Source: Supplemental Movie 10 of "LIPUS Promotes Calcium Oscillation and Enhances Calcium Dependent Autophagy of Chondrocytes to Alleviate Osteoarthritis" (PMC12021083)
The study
The authors culture primary chondrocytes from the knees of mice less than 5 days old, make them inflammatory with interleukin-1beta as a model of osteoarthritis, and test how ultrasound and drugs affect their calcium signalling.

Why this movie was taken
It is one of three movies (9 to 11) comparing LIPUS alone, adenophostin A (AdA, an agonist of the IP3 receptor, a calcium release channel of the endoplasmic reticulum) alone, and both together. The caption gives no condition; from the order of the groups in the figure this is probably AdA alone, without ultrasound, but that is not certain. Cells are loaded with Fluo-4 AM (green, brighter when cytosolic calcium rises) and filmed by fluorescence microscopy in one field. The methods give one image every 0.5 s; the printed clock (min:sec) runs from 00:01 to 09:56. When the drug was added is not stated, and there is no scale bar in the frames.

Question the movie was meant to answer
How does calcium in individual chondrocytes behave over time under this treatment, and in how many cells does it change?

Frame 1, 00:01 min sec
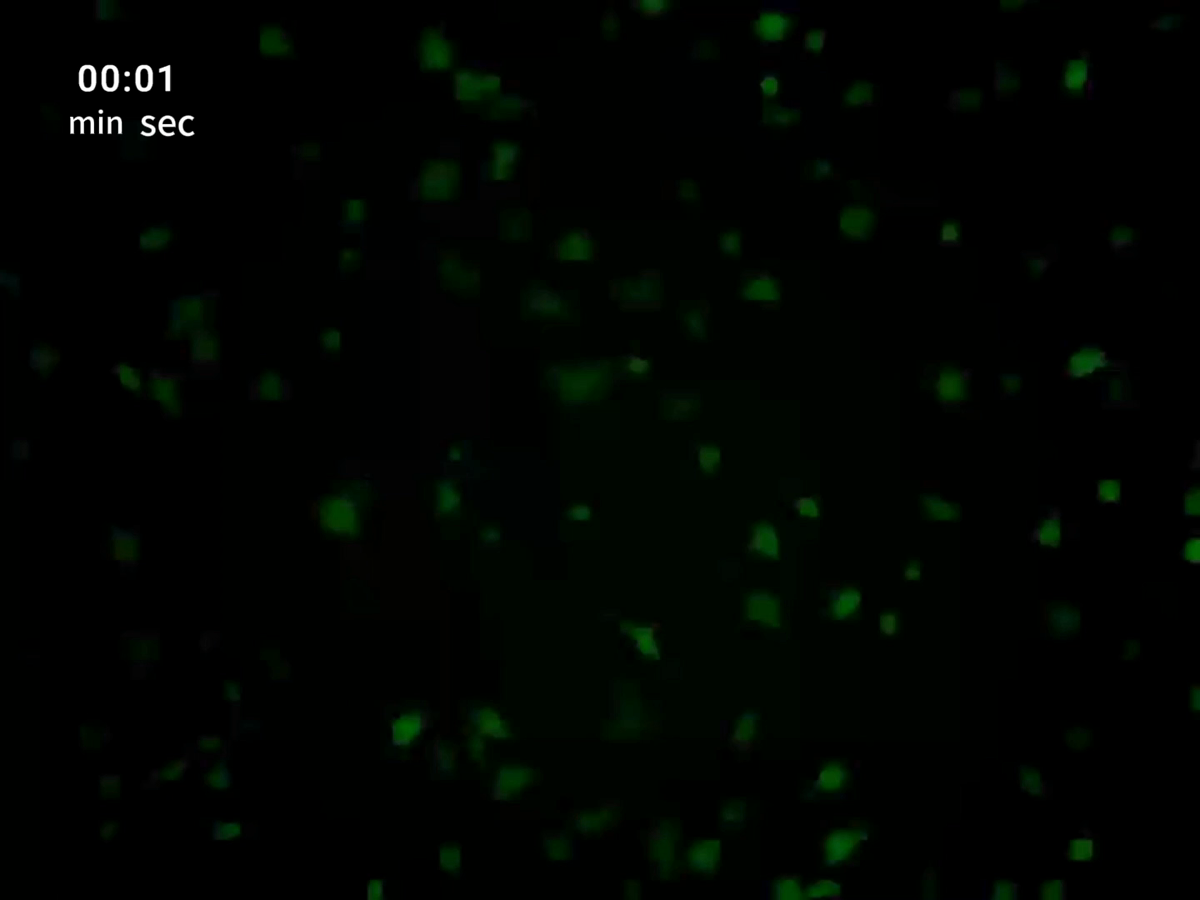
These are primary chondrocytes from newborn mouse knees, the cells that make and maintain cartilage matrix. Their cytosolic calcium is normally kept low by pumps that return it to the endoplasmic reticulum or expel it from the cell. When IP3 receptors open, the reticulum releases calcium into the cytosol, and store depletion can then draw more in through the plasma membrane. In other work, chondrocytes use such signals to link mechanical and inflammatory cues to matrix turnover. If this is the AdA-alone group, the experiment asks whether activating IP3 receptors directly, without ultrasound, is enough to raise calcium. AdA crosses membranes poorly in many cells, so a weak or uneven response would be plausible.

At the start, many tens of cells, mostly separate or in small clusters, hold a dim to moderate Fluo-4 signal, and none stands out as strongly flaring. That fits a population near its resting calcium level, probably already exposed to interleukin-1beta. Brightness varies from cell to cell, but Fluo-4 is not ratiometric, so dye loading, cell thickness and focus could explain this as easily as calcium. One frame cannot show whether any cell is already oscillating, or whether the drug is present; each cell must be compared with its own later signal.

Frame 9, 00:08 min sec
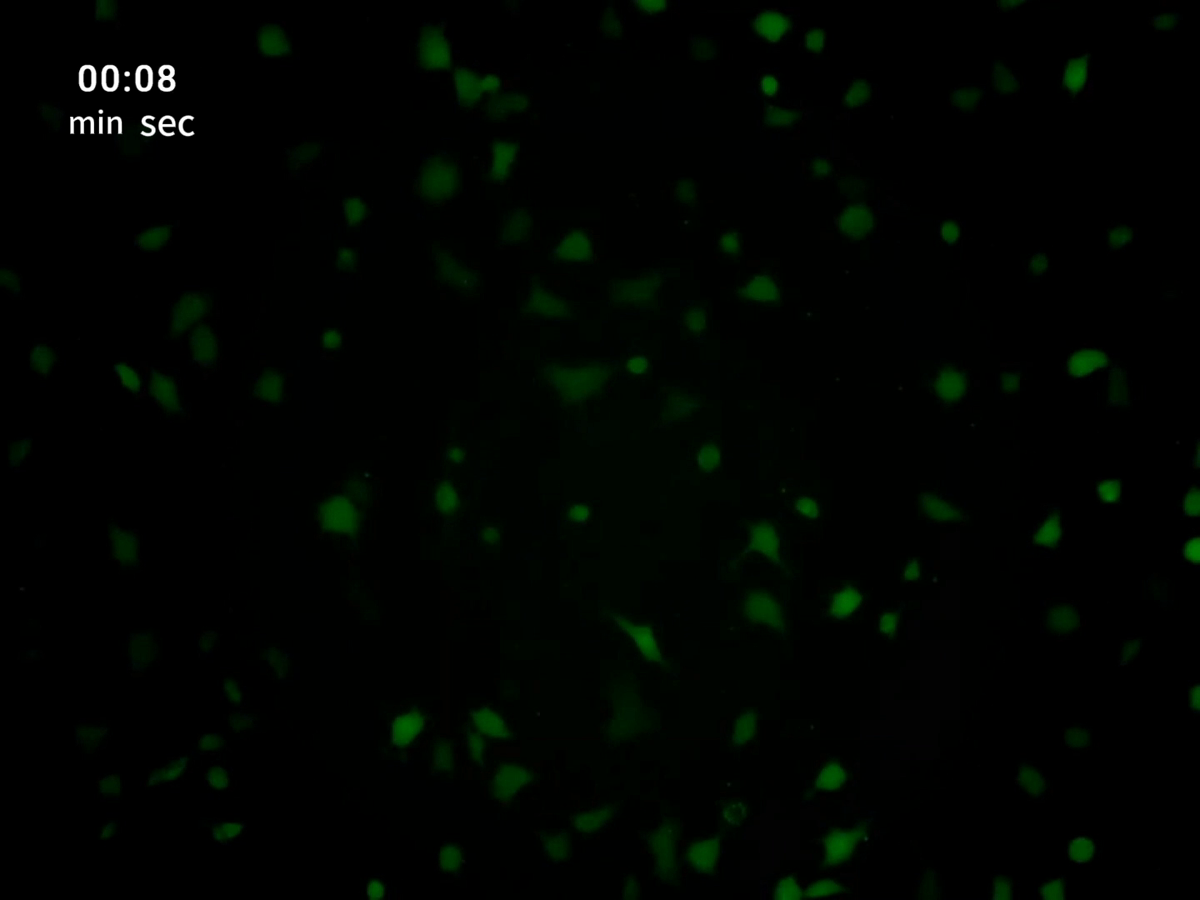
The chondrocytes hold their cytosolic calcium steady over these seven seconds: each cell keeps about the same Fluo-4 brightness, and no flare or spread of signal between neighbours appears. Release, entry and removal of calcium are therefore probably close to balance. The sharper outlines compared with the first frame come from video compression, not from a calcium change. In other work, chondrocyte calcium transients commonly last tens of seconds, so this quiet stretch serves as a short baseline but cannot rule out slow or infrequent oscillation, or a drug that is present but has not yet acted.

The cells' shapes are now readable. Many are rounded or polygonal, while a few are spindle-shaped or extend thin processes, so they differ in how far they have spread on the dish. Thin, spread cells give less signal per area than rounded ones, which probably explains part of the brightness differences between cells.

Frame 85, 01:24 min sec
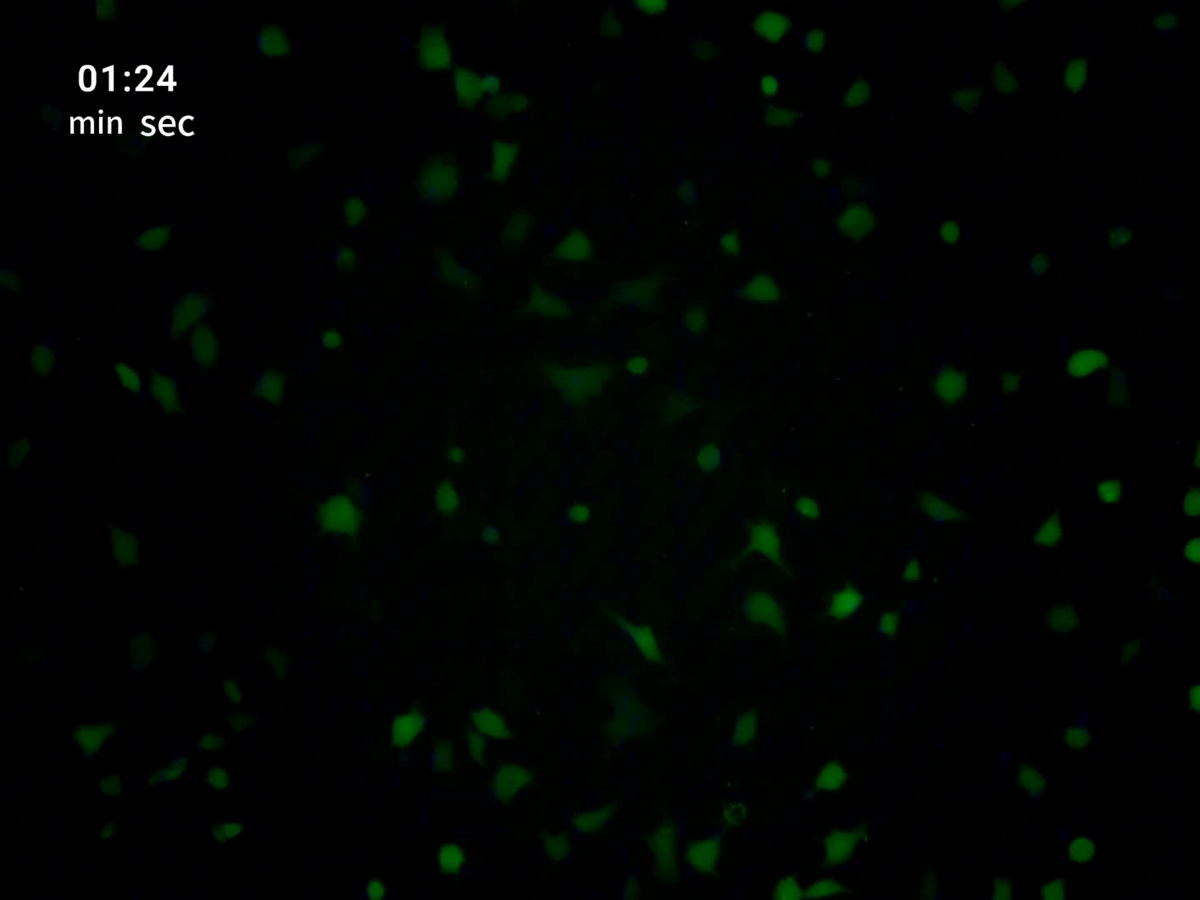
A few separate chondrocytes now raise their cytosolic calcium at different times, while most of the population stays near baseline. In a well-spread cell between the central group and the culture's right side, Fluo-4 brightens by about 00:21 and then eases back slightly. A dim rounded cell farther toward the lower right rises by about 00:33, peaks near 00:58 at over twice its starting signal and has begun to fall by 01:24. A rounded cell near the lower edge is up by 00:59, strongest near 01:11 and also easing by the end. A spread cell at the lower left rises about fourfold within roughly 15 s and peaks near 01:20. Meanwhile an elongated cell near the top right, already bright at the start, gradually clears its calcium.

The responders are scattered and their neighbours do not follow, so a wave passing from cell to cell is unlikely. Reversible rises without matching shape change point to calcium rather than thickness. IP3 receptor release, with or without store-operated entry, could produce them, but Fluo-4 cannot separate these sources. Uneven AdA uptake would explain the scatter; spontaneous activity would too, and the unknown time of drug addition leaves both open.

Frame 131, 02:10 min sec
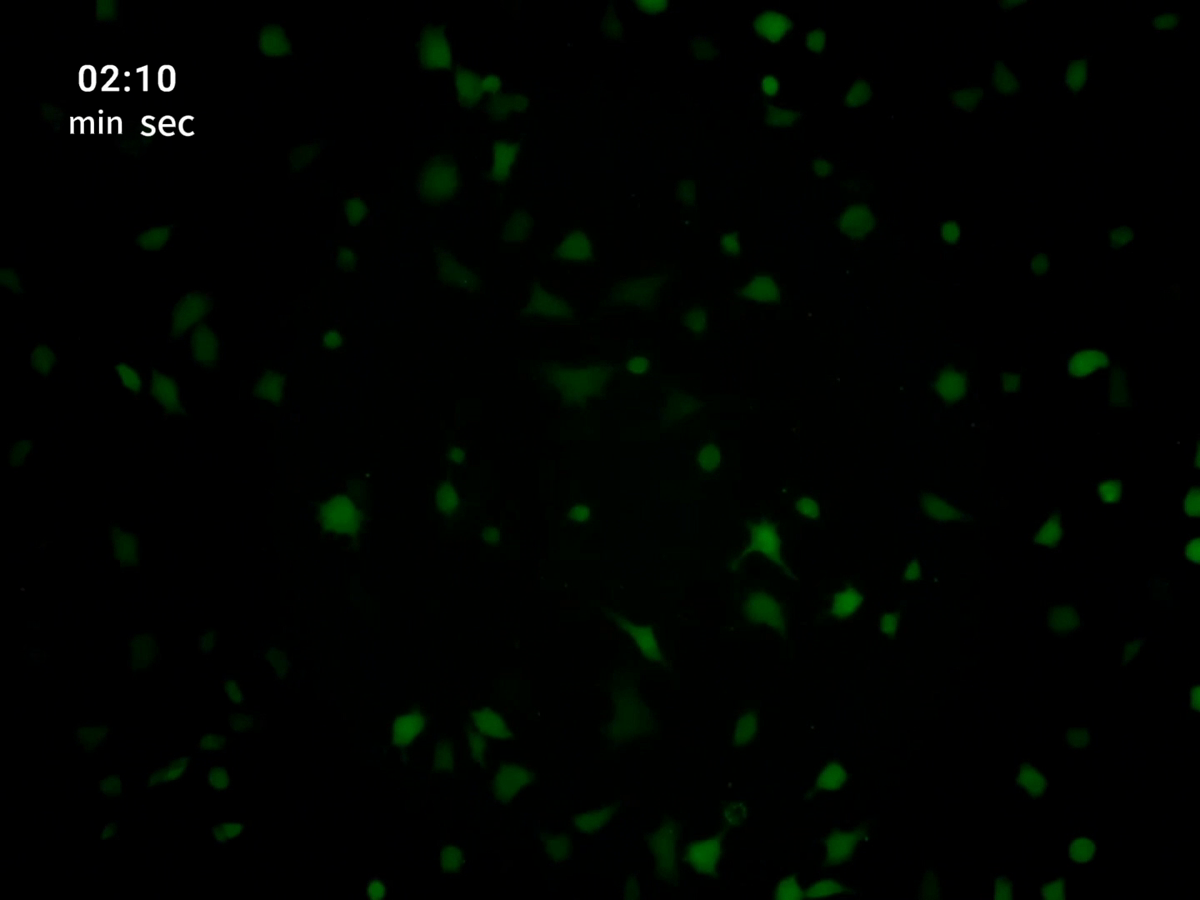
Several chondrocytes that had raised their calcium are now bringing it back down, while others start to rise. The spread cell at the lower left loses most of its Fluo-4 signal within about 25 s, and the rounded cell near the lower edge falls almost as fast. The rounded cell toward the lower right that rose earlier is back near its starting level by 02:10. These rises were therefore transients, each above half its height for roughly 30 to 60 s. Most neighbours hold steady, so dye bleaching or lamp drift cannot explain the falls. Calcium pumps of the reticulum and plasma membrane probably outpace release and entry once channels close.

Meanwhile a small cell just below and left of the lower-right one brightens steadily, as does a spread cell near the bottom edge. A star-shaped cell with processes, right of centre, also climbs through the interval and is among the brightest cells by 02:10. These rises build over tens of seconds, slower than the lower-left cell's earlier jump, which would suit gradual entry or repeated small releases. Activity thus shifts between individual cells without recruiting the population, which suits spontaneous transients or a weak, uneven AdA effect and argues against a uniform, sustained IP3 receptor activation so far.

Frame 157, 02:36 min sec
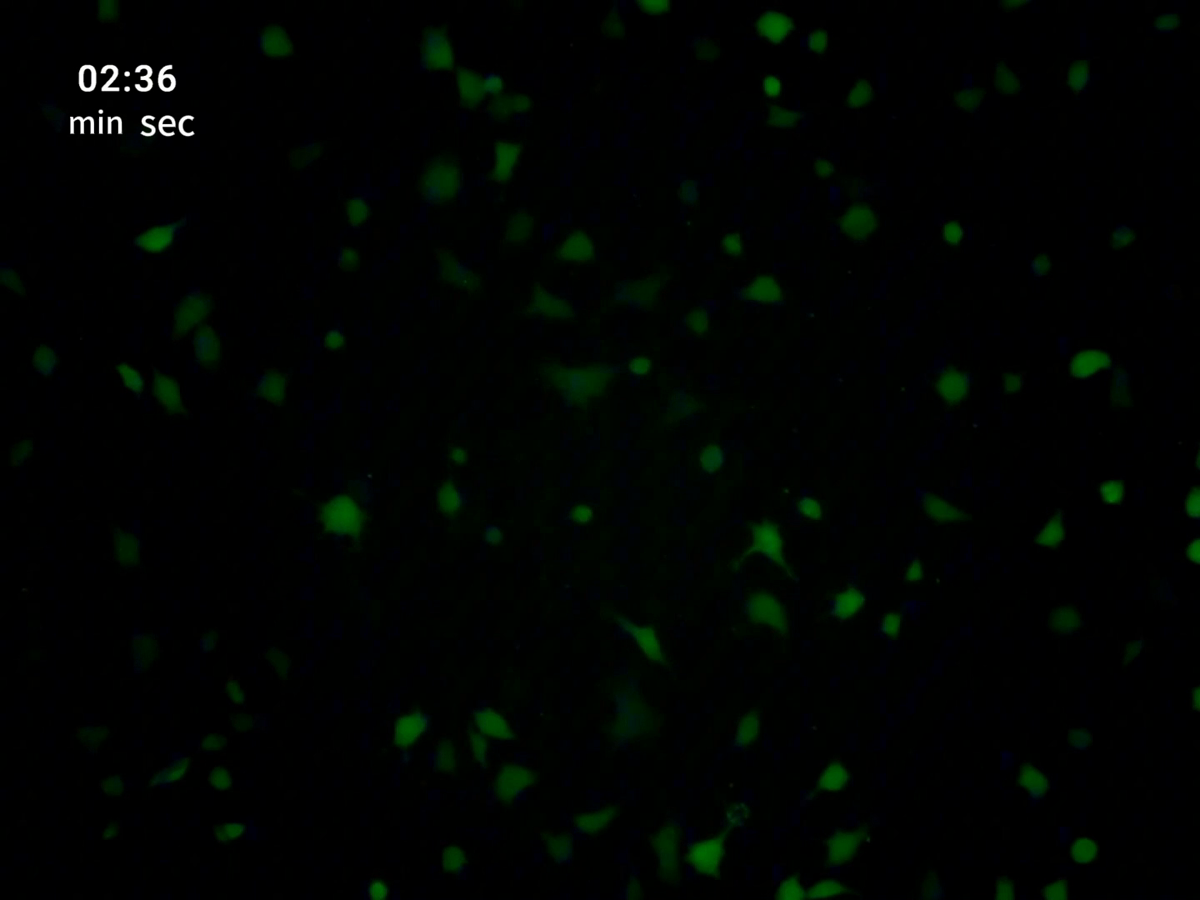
A separate spindle-shaped chondrocyte at the upper left fires the sharpest transient so far, raising its Fluo-4 signal about threefold. It is already climbing by 02:14, peaks around 02:24 and has lost roughly a fifth of its rise by 02:36, so it is past its peak rather than on a plateau. The cell body and its short process brighten together without a clear change in outline, so calcium probably rises throughout the cytosol. The climb over roughly ten seconds would suit regenerative IP3 receptor release, but fast entry could look similar.

Slower rises continue elsewhere. The spread cell near the bottom edge is still climbing toward its maximum, the small cell at the lower right tops out near 02:23, and the star-shaped cell right of centre starts to fall. These cells lie far apart, and the touching pair just below the spindle cell does not follow it, which again points to a trigger within the individual cell rather than a signal passed between cells. Slight dimming elsewhere at the end comes with a tint shift across the image and should not be read as falling calcium. Such unsynchronised events still fit either spontaneous activity or patchy AdA action.

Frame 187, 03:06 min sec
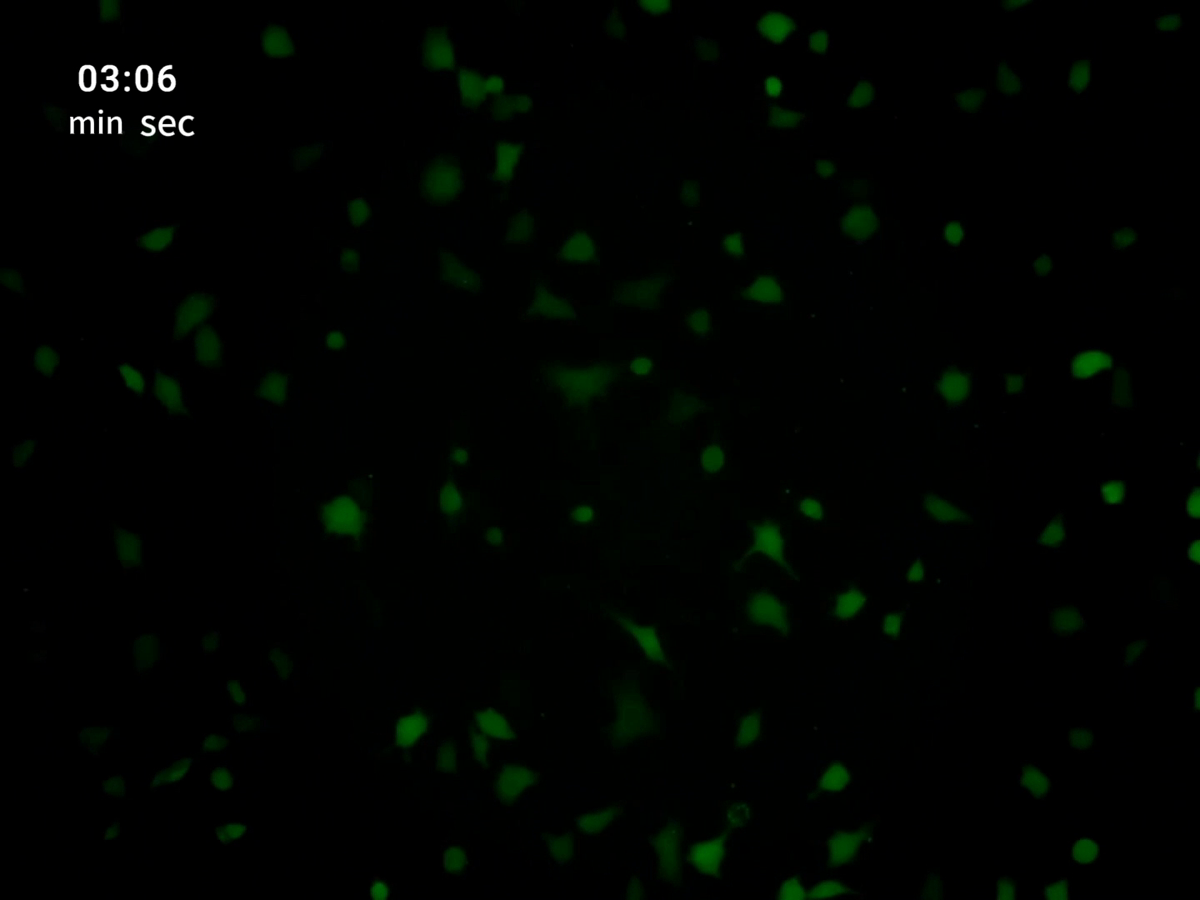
The spindle-shaped chondrocyte at the upper left is now bringing its calcium down: its Fluo-4 signal falls smoothly and is close to its starting level by 03:06. Its rise took roughly ten seconds, but its fall takes more than forty. Its short process also becomes hard to see, more likely because a thin process drops below detection as calcium falls than because it retracts.

This asymmetry would fit fast IP3 receptor release followed by slower clearance by the reticulum and plasma membrane pumps, probably with some residual entry. Dye buffering of calcium could also stretch the fall. A triangular cell at the right loses about a third of its signal, and the spread cell near the bottom edge begins to ease after peaking near 02:44.

One cell goes the other way: the bright bean-shaped cell at the right, some distance above the triangular one, rises by about a quarter to a peak near 02:57 and eases slightly by 03:06. Most other cells hold steady, so any drug already present is not driving a general calcium rise, but the culture is not silent between the larger transients.

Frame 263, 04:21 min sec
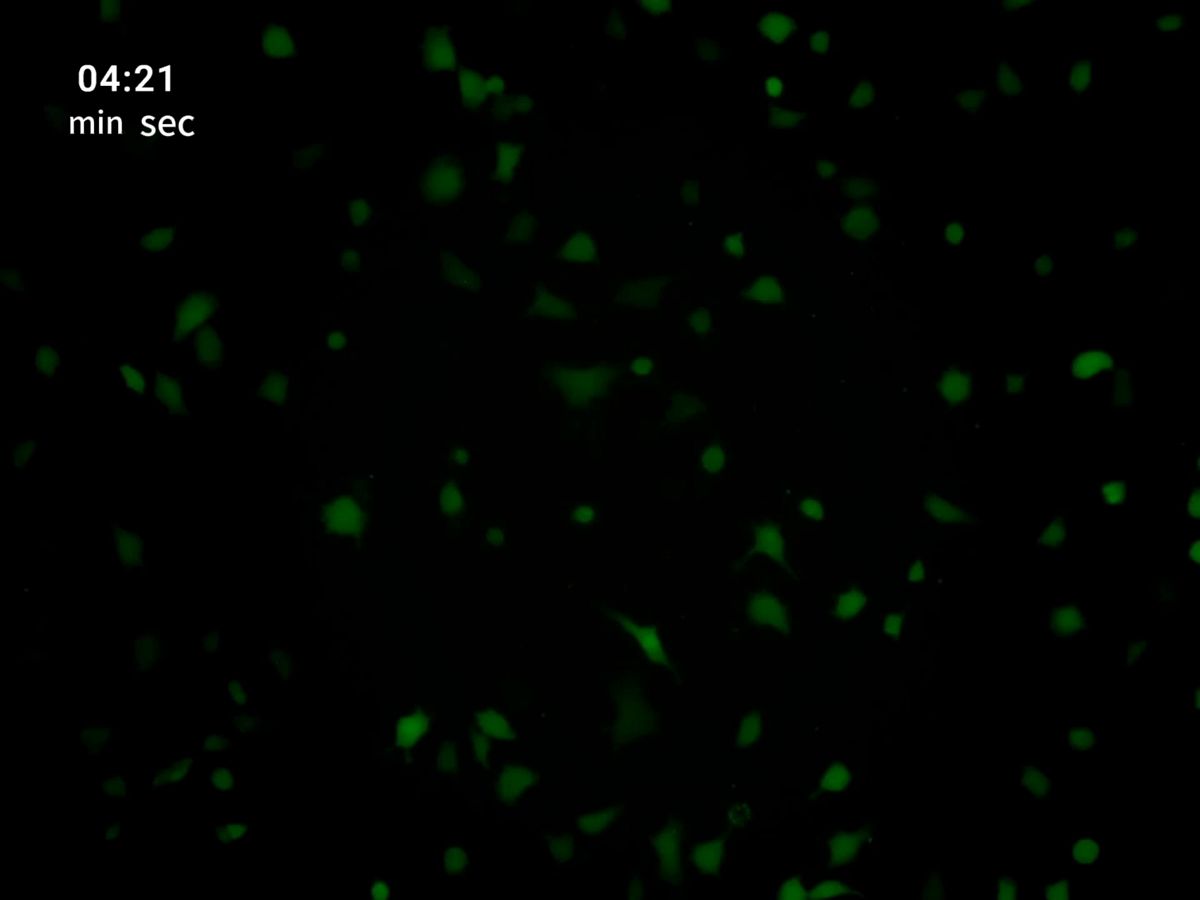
Calcium activity keeps moving between individual chondrocytes. A small cell right of centre nearly doubles its Fluo-4 signal: it is up by 03:19, already easing at 03:31 and near baseline soon after 03:56. A thin process shows only around its peak, supporting the view that such processes fade below detection rather than retract. As it settles, a rounded cell farther right rises sharply between 03:56 and 04:08, peaks near 04:11 and is easing but still raised at 04:21. A faint spread cell at the upper right, just above a large round one, rises from near invisibility to a peak around 04:20. The spindle-shaped cell near the centre brightens modestly late on, while the spread cell near the bottom edge that rose earlier has faded.

The upper cell of the touching pair at the upper left climbs slowly over the last minute and is still rising, and its partner stays level. The spindle-shaped cell just above them remains at its resting level after its transient.

Most cells remain steady, though more are raised together now than in the first minutes. Unsynchronised transients of different speed suit IP3 receptor release and entry in single cells, but still cannot separate spontaneous activity from weak AdA action.

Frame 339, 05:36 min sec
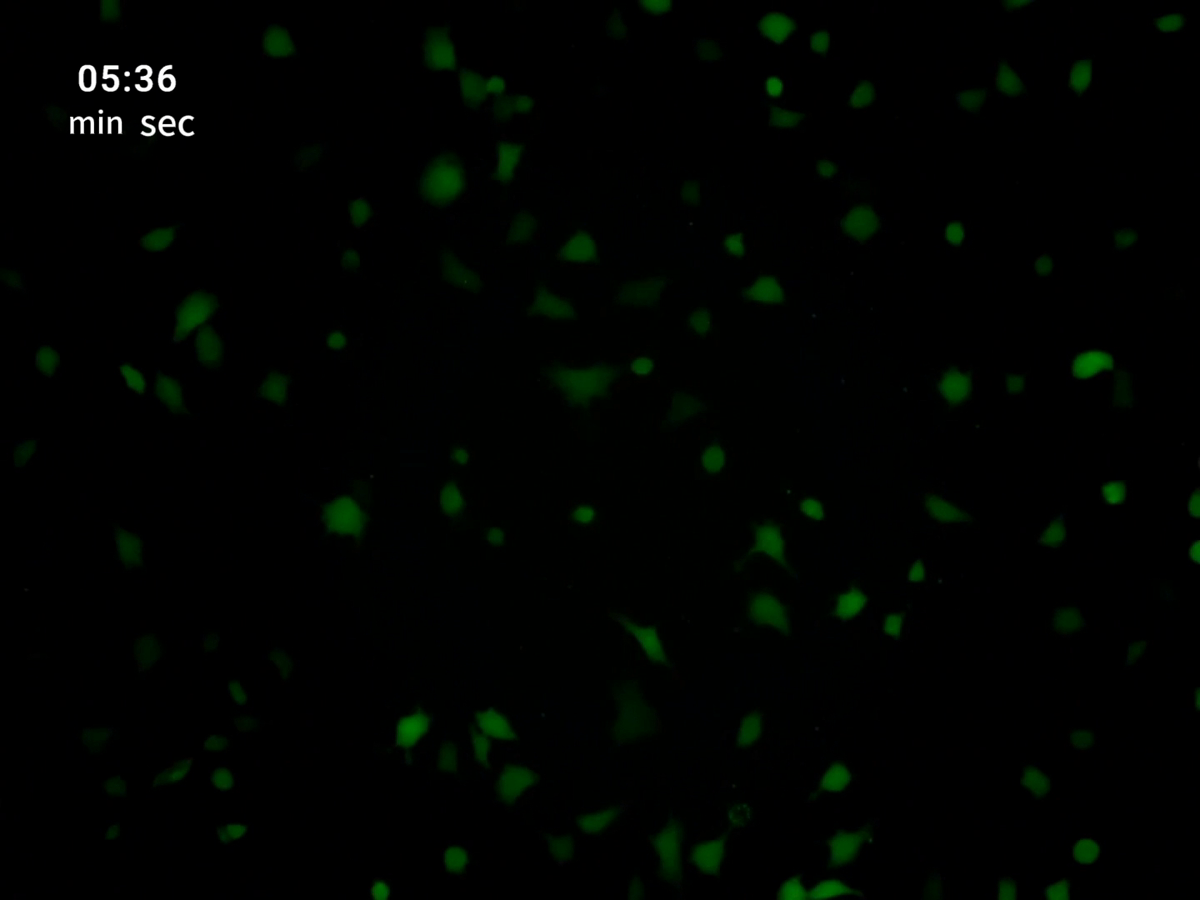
This is the most active stretch so far: as some chondrocytes clear calcium, at least as many start new rises. The upper cell of the touching pair at the upper left climbs to a peak near 05:04, almost three times its resting signal, while its partner barely changes. The bean-shaped cell at the right rises to a peak near 04:43, dips, and peaks again near 05:23. A rounded cell near the lower edge fires its second transient, peaking near 05:09, about four minutes after its first. The spindle-shaped cell at the upper left also repeats, near 05:01, but much more weakly. Two cells near the top right and two touching cells at the bottom edge rise as well.

Repeats show that these cells recovered between events, probably by refilling their stores; incomplete refilling or partly inactivated IP3 receptors might explain a weaker second event.

Other cells settle. The rounded cell at the right is back near baseline by about 04:50. A smaller cell below it completes its second transient, and the faint spread cell at the upper right falls almost to background. The spindle-shaped cell near the centre eases.

The active cells remain a scattered minority, so this is more frequent individual firing, not a synchronous drug response.

